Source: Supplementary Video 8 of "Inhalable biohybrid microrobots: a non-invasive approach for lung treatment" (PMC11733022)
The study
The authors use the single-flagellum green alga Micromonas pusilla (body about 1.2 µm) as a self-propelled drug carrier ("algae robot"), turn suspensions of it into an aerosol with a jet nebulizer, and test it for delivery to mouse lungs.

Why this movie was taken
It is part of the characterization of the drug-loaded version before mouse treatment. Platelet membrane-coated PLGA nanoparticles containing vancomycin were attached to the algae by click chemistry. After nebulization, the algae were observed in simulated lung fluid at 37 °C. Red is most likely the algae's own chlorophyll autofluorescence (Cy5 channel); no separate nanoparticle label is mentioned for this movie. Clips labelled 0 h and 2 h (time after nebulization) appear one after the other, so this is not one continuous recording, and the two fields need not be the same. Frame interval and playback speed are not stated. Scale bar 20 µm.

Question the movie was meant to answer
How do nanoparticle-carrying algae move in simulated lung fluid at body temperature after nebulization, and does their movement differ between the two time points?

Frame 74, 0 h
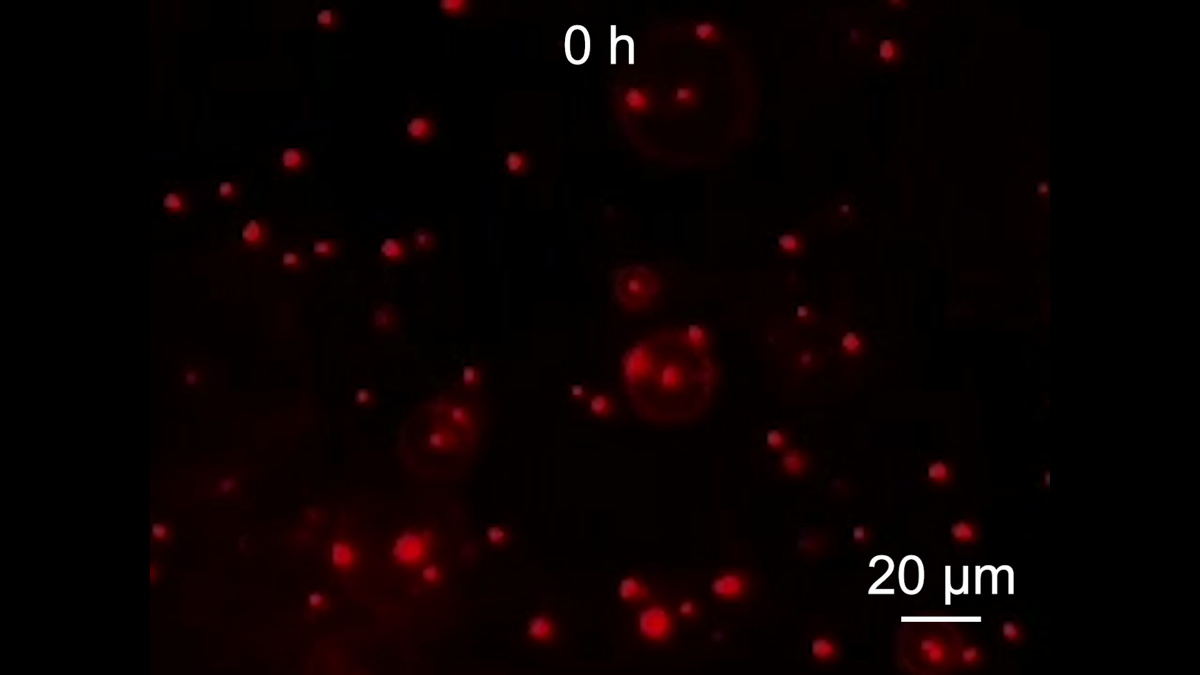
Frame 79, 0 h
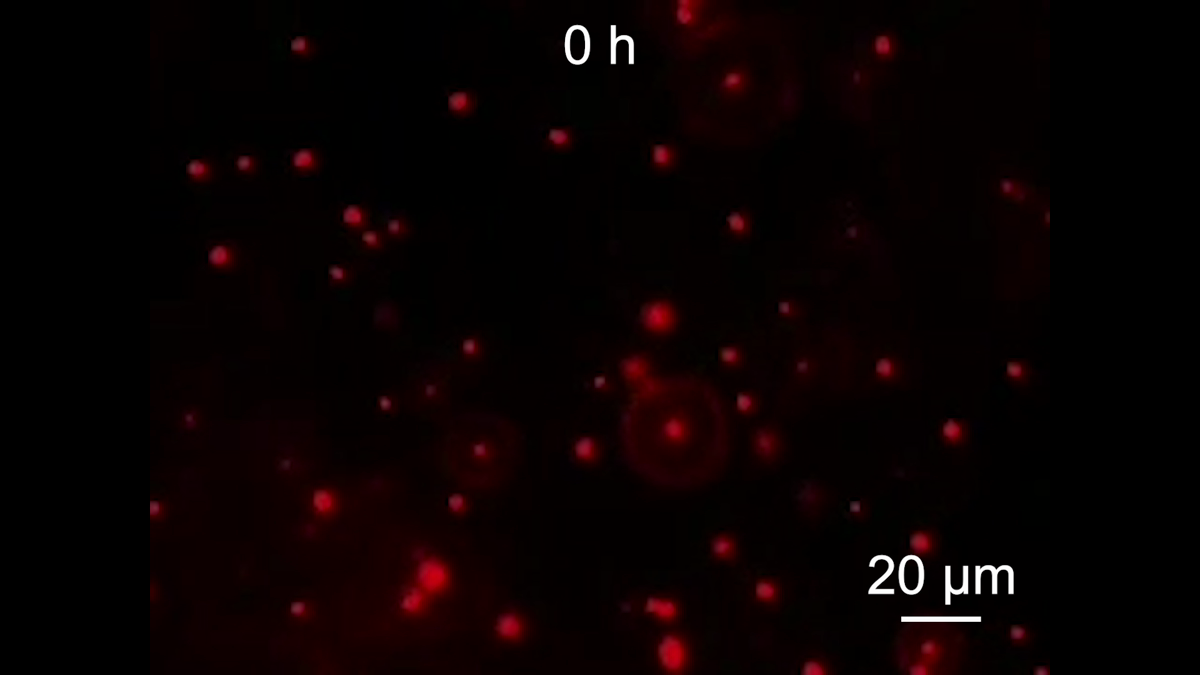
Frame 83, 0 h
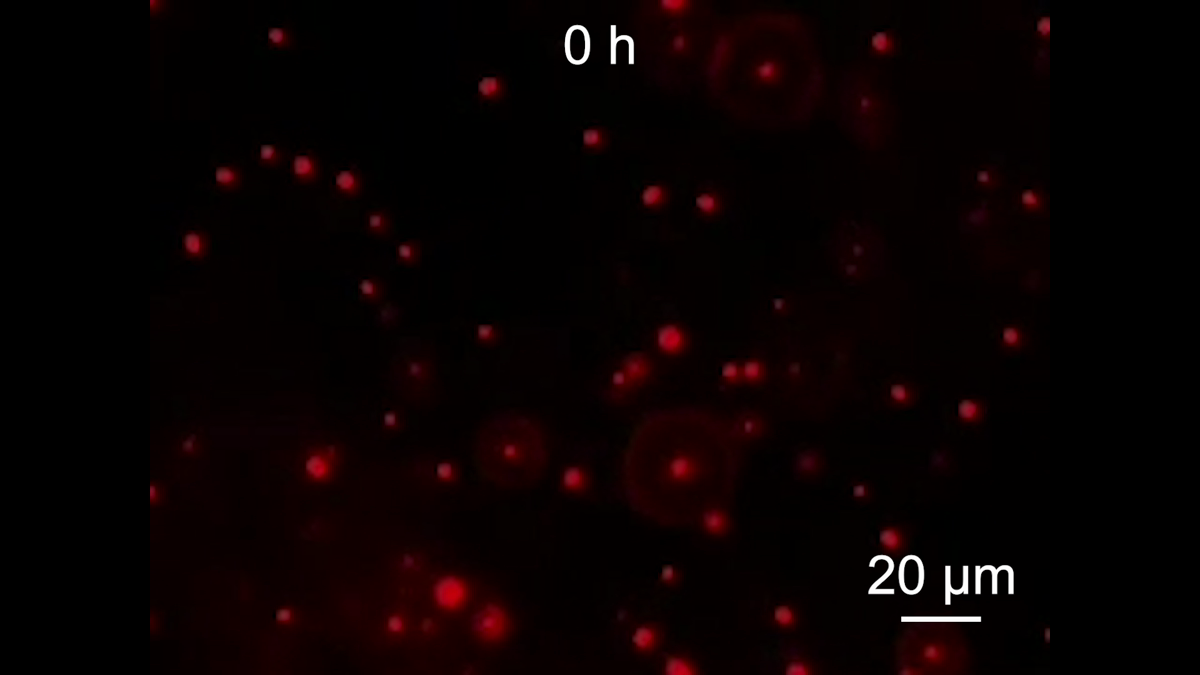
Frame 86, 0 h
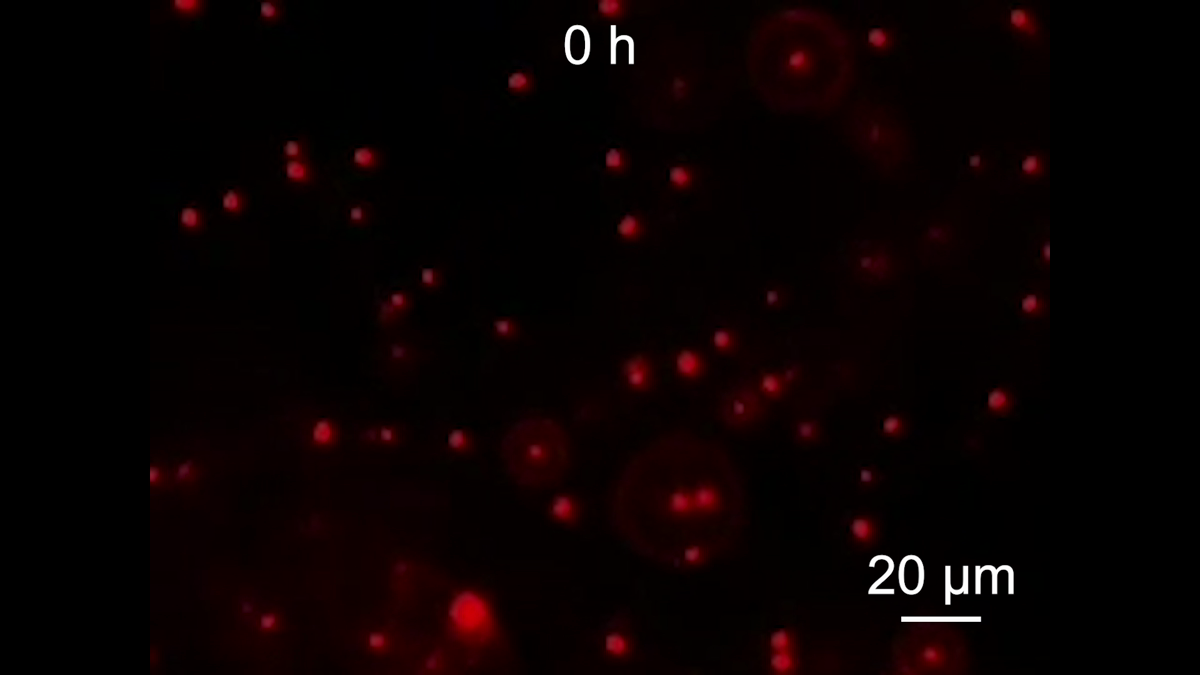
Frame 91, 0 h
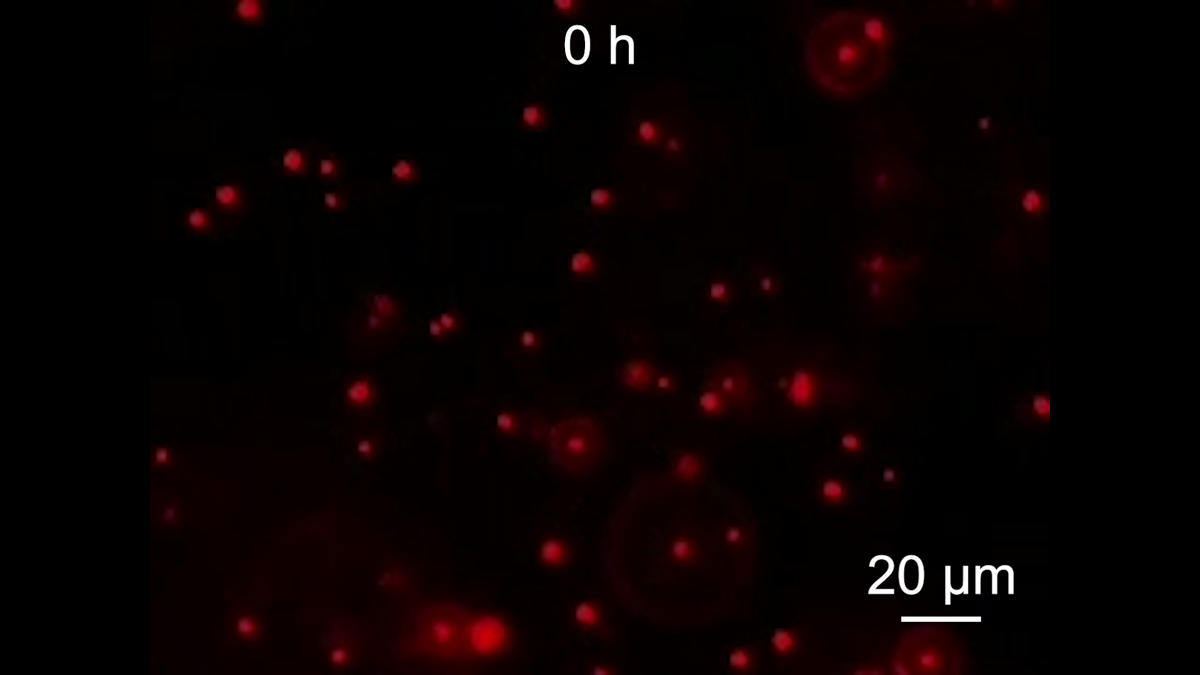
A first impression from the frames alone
Loaded algae nearly all circle clockwise, at 0 h and again at 2 h. Seen: of 27 swimmers followed over one long 0 h stretch, 21 turned clockwise and two the other way. At 2 h clear turns are clockwise almost without exception, on loops with different centres and with stationary cells between them, so one shared vortex cannot explain them. Inference: randomly placed cargo should give both senses, so the handedness probably belongs to the flagellar motor, perhaps acting beside a surface. Other work: bacteria swimming beside walls circle with one handedness. The background does not mention circling. It would lengthen contact with an airway surface but slow spreading, which matters for a drug carrier. A companion movie of unloaded algae at 22 °C turns the same way, so cargo and warmth are not needed.

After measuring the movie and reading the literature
Turning alga swimmers go almost only clockwise
Micromonas algae, with or without drug cargo, almost always turn clockwise on screen when they turn (758 of 784 turning tracks in the companion clips), although a large minority at 0 h swims nearly straight and the cause, perhaps a nearby surface, was not tested.

What could not be tested comes first: no file gives height above a surface, the opposite wall, dead or inhibited cells, the beat, or the image orientation. The cause of the turning is therefore inferred, and 'clockwise' means clockwise on screen.

Micromonas cells in these movies turn one way. At 0 h, 81 of 129 tracks of drug-loaded cells turned more than 30 degrees clockwise, 5 counterclockwise and 43 neither; at 2 h, 68 of 71 turned clockwise and 1 counterclockwise. Beyond half a circle it was 48 and 41 clockwise with none opposed. A second linker found one counterclockwise loop at 0 h, so exceptions exist. Mirroring the frames inverted the result, and a time-coloured projection shows the loops directly. The first reader's count is right, but 'nearly all circle' fits 2 h; at 0 h it should read 'nearly all that turn'.

Headings of cells more than 30 px apart are uncorrelated, and stuck cells at 2 h stay put, which argues against a shared flow. In Videos 1, 4 and 5, unloaded cells at 22 C turn the same way in all 11 clips: 758 clockwise to 26. Cargo, body heat and nebulization are not needed for the sense.

Why? At 0 h the brightest third turns at 6.6 degrees per frame (50 to 3) and the dimmest at 0.5 (33 to 20), as expected if sharp cells lie beside a surface and dim ones do not. Within single tracks the trend is weaker (14 of 19). Evidence against is real: there is no such trend at 2 h, it is absent or weak in six of 13 clips, and in some the dim cells turn strongly too. Surface circling by a chiral swimmer, known in E. coli, remains the best reading at 0.62. An asymmetric planar beat, as in sea urchin sperm, or a helix viewed end-on is not excluded. The flagellar part of the original interpretation is plausible and untested.

The paper's figure for this experiment, Supplementary Fig. 31, gives speed, motile ratio and viability, not paths. Its example paths elsewhere are short and open, and the passages read do not mention circling. Searches found no such report for Micromonas. New is the organism; the phenomenon is a known kind.

Loops are tighter in some unloaded clips (3-5 um against about 13 um), but unloaded high-density clips match the loaded ones and radius depends on the linker. Slower spreading of a carrier is inference only.

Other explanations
1) Asymmetric, nearly planar beat in a cell lying on or near a surface, as in sea urchin sperm: 0.20. Cannot be separated from the leading reading without beat imaging; the dim clockwise cells in some clips fit it as well. 
2) Helical swimming seen end-on, with all cells heading toward or away from the excitation light: 0.12. Would give one sense; 10-14 um loops staying in focus for tens of frames argue against, but the 3-5 um loops of Videos 1 and 4 are not so constrained. Light response untested. 
3) Shared vortex, flow or drift: 0.02. No heading correlation beyond 30 px, stuck cells still at 2 h, separate loop centres. 
4) Tracking artefact: 0.01. Mirror test inverts, loops visible by eye. 
5) Cargo, heat or nebulization setting the sense: 0.03. Unloaded 22 C cells, including before nebulization, turn CW too (63:3 in V4 before).

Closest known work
Nearest, opened by passages: PMC4438609: E. coli circles CW near a solid boundary, CCW near a liquid-air interface, straight in bulk. Same: one-handed circles. Differs: bacterium with rotary motors; wall position known there, not here. 
Opened by passages: PMC8249298: sea urchin sperm circle at a chamber surface (radius 31 um), attributed to an asymmetric, almost planar beat; human sperm roll in one direction at both walls. Same: eukaryotic flagellum, circles or fixed roll near a surface. Differs: large cell, beat resolved. 
Not opened, abstracts only: PMC10729817, PMC5308837, PMC13078776. 
Left as new: only the organism, i.e. one-sided circling of Micromonas, loaded and unloaded. Micromonas searches gave no paper on circling; they cover open PMC titles and abstracts only. An older report on central-pair rotation in Micromonas is remembered, not retrieved.

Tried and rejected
The first linker on half-rate Videos 4 and 5 made several clips look mostly straight, and a check then seemed to show sharp cells swimming straight. The projection showed tight circles it had missed. A turn-predicting linker, checked on the main movie at full and half rate, replaced it; the straight reading is withdrawn for those clips. It also withdraws any claim that sharp and dim cells differ in every movie: the trend is absent or weak in six of the 13 clips in a check. A check had 11 CCW tracks beyond 90 deg against 82 CW in V4 1e10; a check has 9 CCW to 102 CW above 1.5 deg/frame. That cargo widens loops was considered and rejected as confounded.

